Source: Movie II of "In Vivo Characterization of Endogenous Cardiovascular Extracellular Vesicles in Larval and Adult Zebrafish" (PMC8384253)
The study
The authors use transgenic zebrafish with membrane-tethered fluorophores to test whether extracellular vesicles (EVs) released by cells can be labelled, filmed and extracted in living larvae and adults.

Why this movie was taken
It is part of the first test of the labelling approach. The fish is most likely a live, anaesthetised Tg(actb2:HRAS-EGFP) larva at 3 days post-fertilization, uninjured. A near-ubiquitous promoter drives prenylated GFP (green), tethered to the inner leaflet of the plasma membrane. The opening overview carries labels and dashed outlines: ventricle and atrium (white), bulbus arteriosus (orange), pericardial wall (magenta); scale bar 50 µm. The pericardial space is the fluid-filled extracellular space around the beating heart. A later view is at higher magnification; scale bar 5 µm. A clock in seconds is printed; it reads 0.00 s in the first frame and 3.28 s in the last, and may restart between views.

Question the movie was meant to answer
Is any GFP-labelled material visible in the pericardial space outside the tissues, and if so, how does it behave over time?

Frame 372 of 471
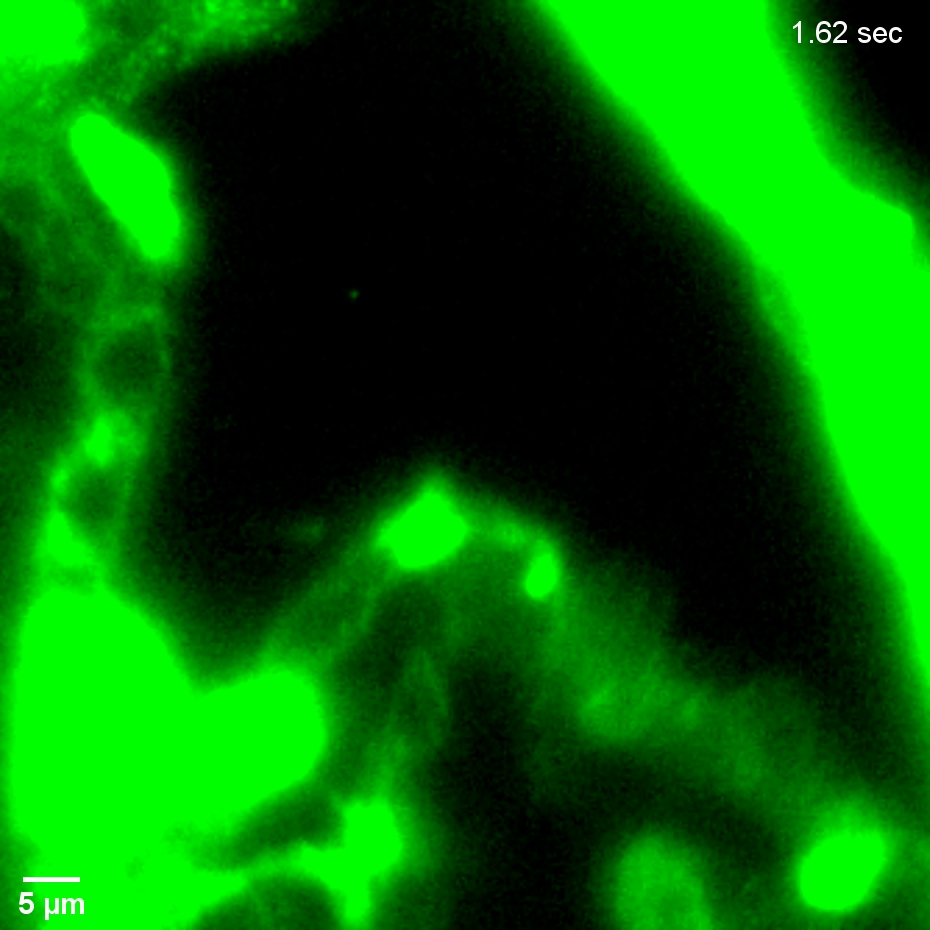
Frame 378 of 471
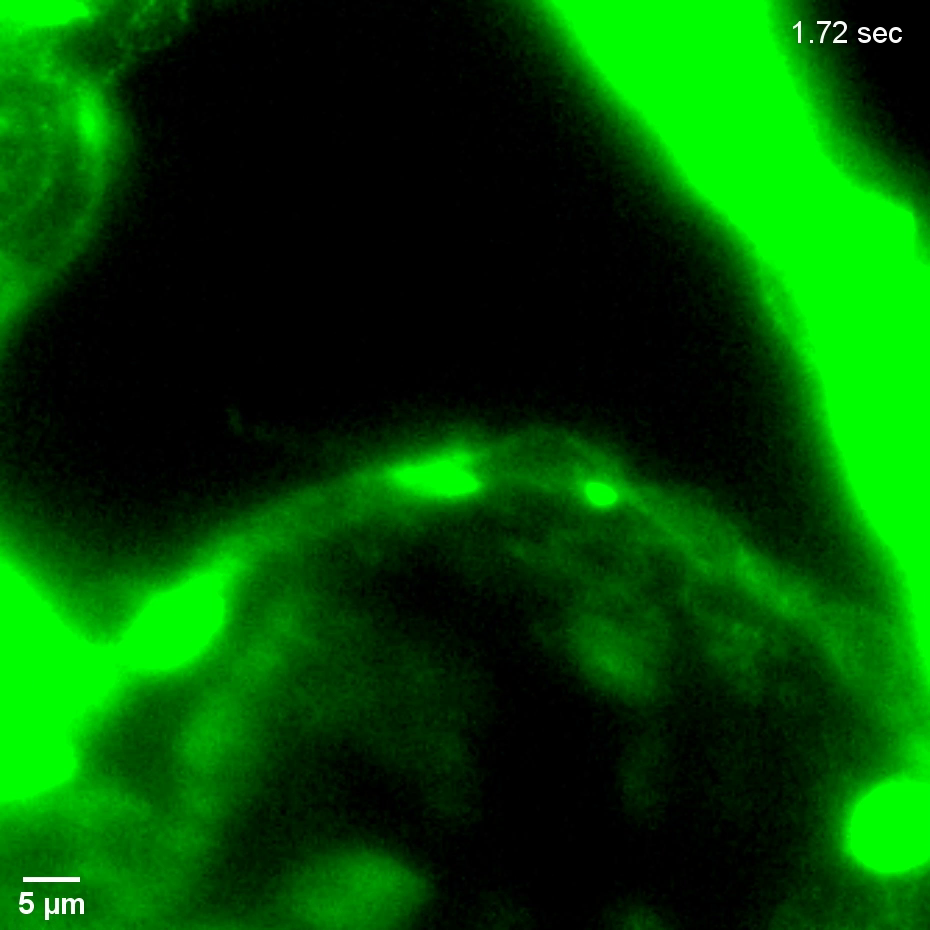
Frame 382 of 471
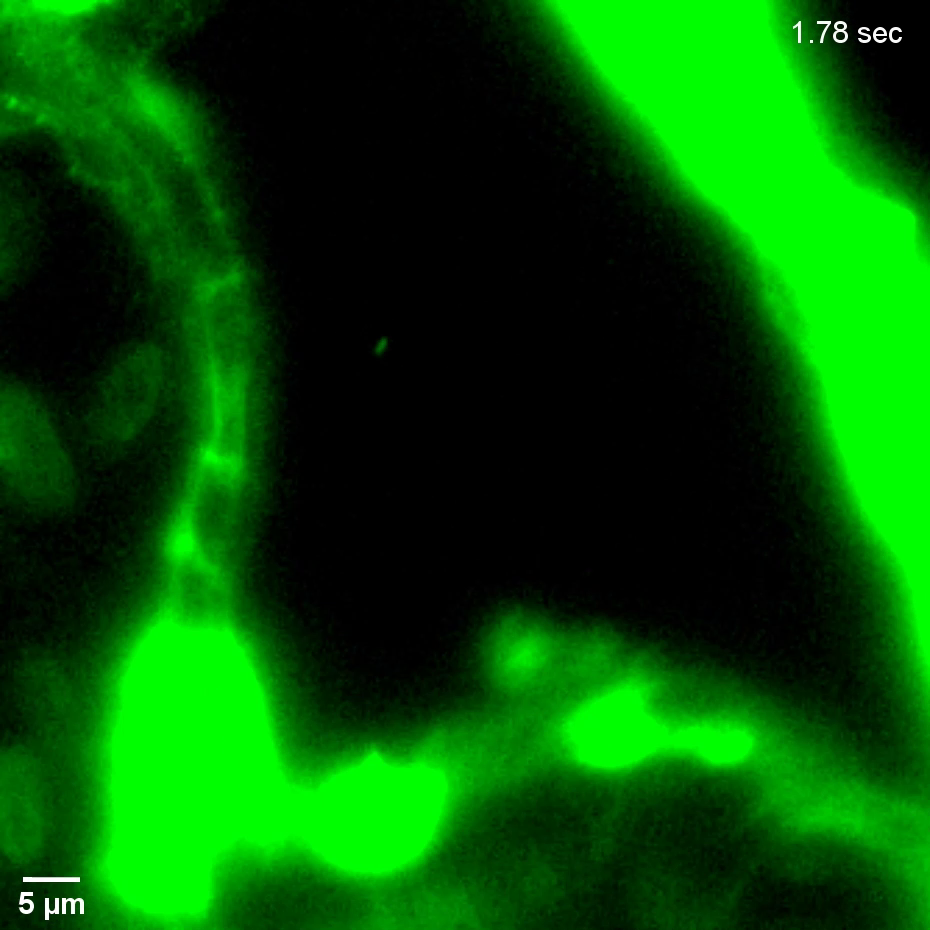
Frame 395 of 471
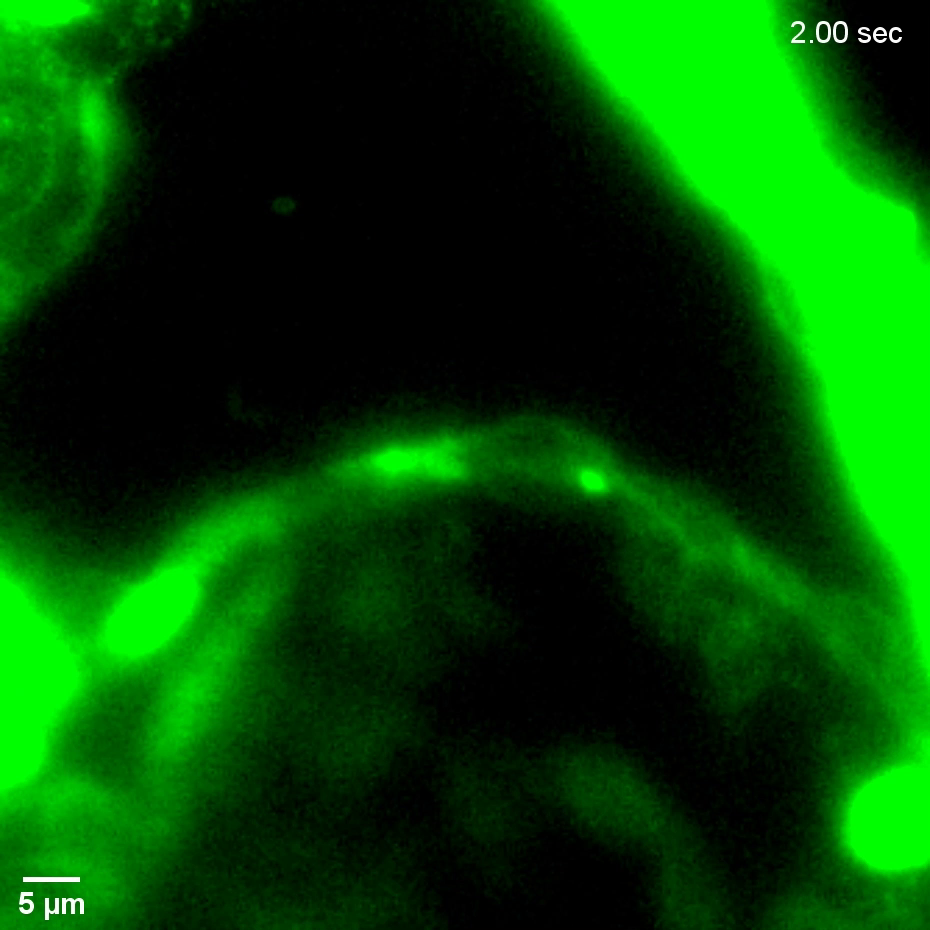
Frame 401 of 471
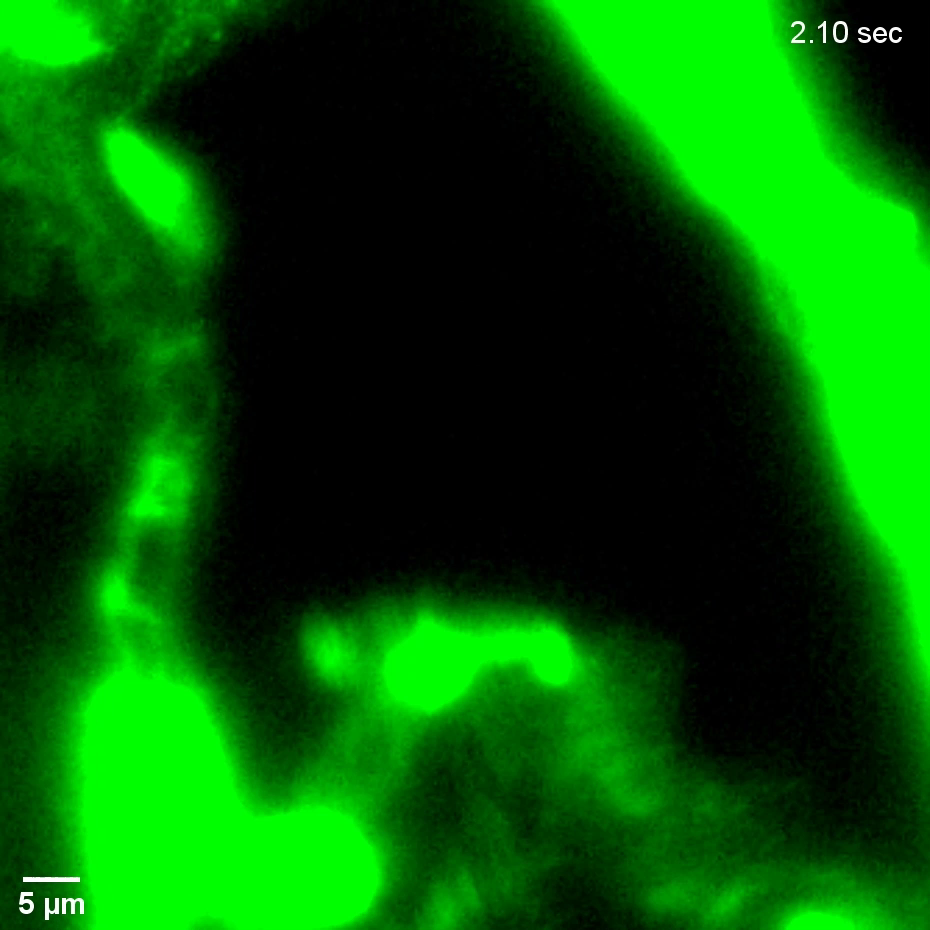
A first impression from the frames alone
A labelled strand or small cell cluster projects from the atrial surface into the pericardial fluid and folds and unfolds every beat. Seen: a rounded, streaked body 3–5 µm wide (frames 309, 401, 417, 430) alternates with a bent strand about 12 µm long (403, 457, 468) or a small remnant (471). It stays beside the same roof cell for many beats and takes the same form at the same phase. It is not in the authors' labels. Established knowledge: around 2–3 dpf, zebrafish epicardial precursors form clusters near the atrioventricular junction, and cells can be released into pericardial fluid and moved by heartbeat-driven flow. Inference: this may be such a villus or bridging precursor cell, a trailing process or a loosely anchored sheet. A long flexible membrane repeatedly sheared by flow would also be a plausible source of the free GFP particles, although no shedding is seen.

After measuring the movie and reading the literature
A flexible strand projects from the beating atrium
In one living zebrafish larva, a thin membrane strand about 13 micrometres long stands out beside the outer surface of the atrium into the pericardial fluid and returns in nearly the same shape in all 13 heartbeats that could be checked; whether it is a cell process or a slice through a fold cannot be settled from this film.

Three tests this claim needs could not be run: a volume, a lineage marker and a second fish. So what follows is about one structure, in one plane, in one larva.

The movie was made to show labelled vesicles in the fluid around the heart of a 3-day-old zebrafish. The first reader noticed an unlabelled projection on the outer face of the atrium, near the groove with the ventricle.

The projection is real. After removing duplicate and held frames, the heart repeats every 13-14 unique frames. At the same phase the same bent strand, with a knob at its base, appears in 8 of 8 close-view beats and 5 of 5 overview beats. Template matches at that phase are 0.62-0.72 in the close view, against 0.56 or less outside the neighbouring frames. A strand also appears above the filled atrium in 7 of 7 close-view beats, but faintly in some: the weakest match is 0.65 against an off-phase maximum of 0.58. The knob sits 9-10 micrometres from one roof cell in 5 of 6 beats.

What is not shown is that it "folds and unfolds". In-plane signal drops several-fold within a few frames and returns next beat. Material is leaving and re-entering the light-sheet plane as the atrium moves, so much of the change from knob to strand to dot is different slices of one object. Bending may occur, but cannot be separated from this.

The main rival is a fold of the atrial wall cut by the sheet. At contraction a dim second layer overlies the roof, with the knob as its end, so I give this 35%. Against it, a narrow strand of similar length, about 13 micrometres in the three frames measured by eye, is present when the atrium is filled and its wall smooth, and its tip ends in open fluid. I favour a process or flap of a surface cell at 55%; attachment itself is inferred, because the base lies in glare.

Its identity is open. Epicardial precursors form clusters and bridges near this junction at this age, but normally do not attach to the atrium. A mesothelial cell or leukocyte would fit too. Vesicle shedding was not seen and not tested.

The passages of the paper I read do not mention it. Supplemental Figure IG seems to contain the spike and a wisp, unmarked; Figure 2 and Supplemental Figure III do not show this surface with this reporter. No other opened movie could test repetition. This is a modest lead; phase-gated volumes with a lineage reporter would settle it.

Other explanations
1) Crest or edge of an atrial wall fold, or neighbouring curved wall, cut by the light sheet: about 35%. For: at contraction (74, 89, 446-449) a dim band lies over the whole roof with the knob as its end; signal enters and leaves the plane. Against: a narrow wavy strand flanked by fluid is also present in 7 of 7 filled-phase beats, when the wall is smooth. Not excluded without a volume.
2) Strand bridging to ventricle or pericardial wall: about 6%. For: the tip nears the ventricular glow at 420 and 468. Against: the tip stays in open fluid when the ventricle moves away (441, 457). An attachment in another plane is not excluded.
3) Free debris or a floating cell: about 3%. Against: it returns to the same place in 13 of 13 beats.
4) Display, splice or compression artefact: below 1%. Against: both views, many unique frames.
5) Source of the free GFP particles: no evidence. No shedding was noticed in the frames viewed, and particles were not tracked, so this is untested.

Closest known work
Nearest: PMC4048602 (passages opened). Epicardial precursors near the AV junction bridge from pericardial wall to heart at 72 hpf, with aggregates in the fluid. Same: stage, region, material projecting in pericardial fluid. Differs: tcf21-marked multicellular clusters bridging to the ventricle. Left as new: only an unidentified thin strand beside the atrial surface, with no second attachment in the plane, in one fish.
PMC4050495 (passages opened): review; flow-driven release of precursors, but no attachment to the atrium in normal development. This counts against the epicardial reading.
PMC6633599 (passages opened): precursors extrude from the dorsal pericardium near the AV canal; pericardial wall, not atrium.
PMC8448080 (not opened; search opening only): protrusions as platforms for vesicle shedding in general, not in the heart.

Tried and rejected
Duplicate or held frames as cause: removed, structure persists. Display stretching: rejected, present in 5 of 5 overview beats. In-plane folding as sole cause: disfavoured. Bridge to the ventricle in this plane: disfavoured. Other movies as controls: no suitable reporter and field. Results against or weak: frame 467, next to a strand frame, matches at only 0.44; filled-phase matches (0.65 lowest) sit close to the off-phase maximum of 0.58; automatic segmentation failed or merged objects at 435, 465 and in the filled phase because of the frame edge and roof glare, so lengths were read by eye in three frames.

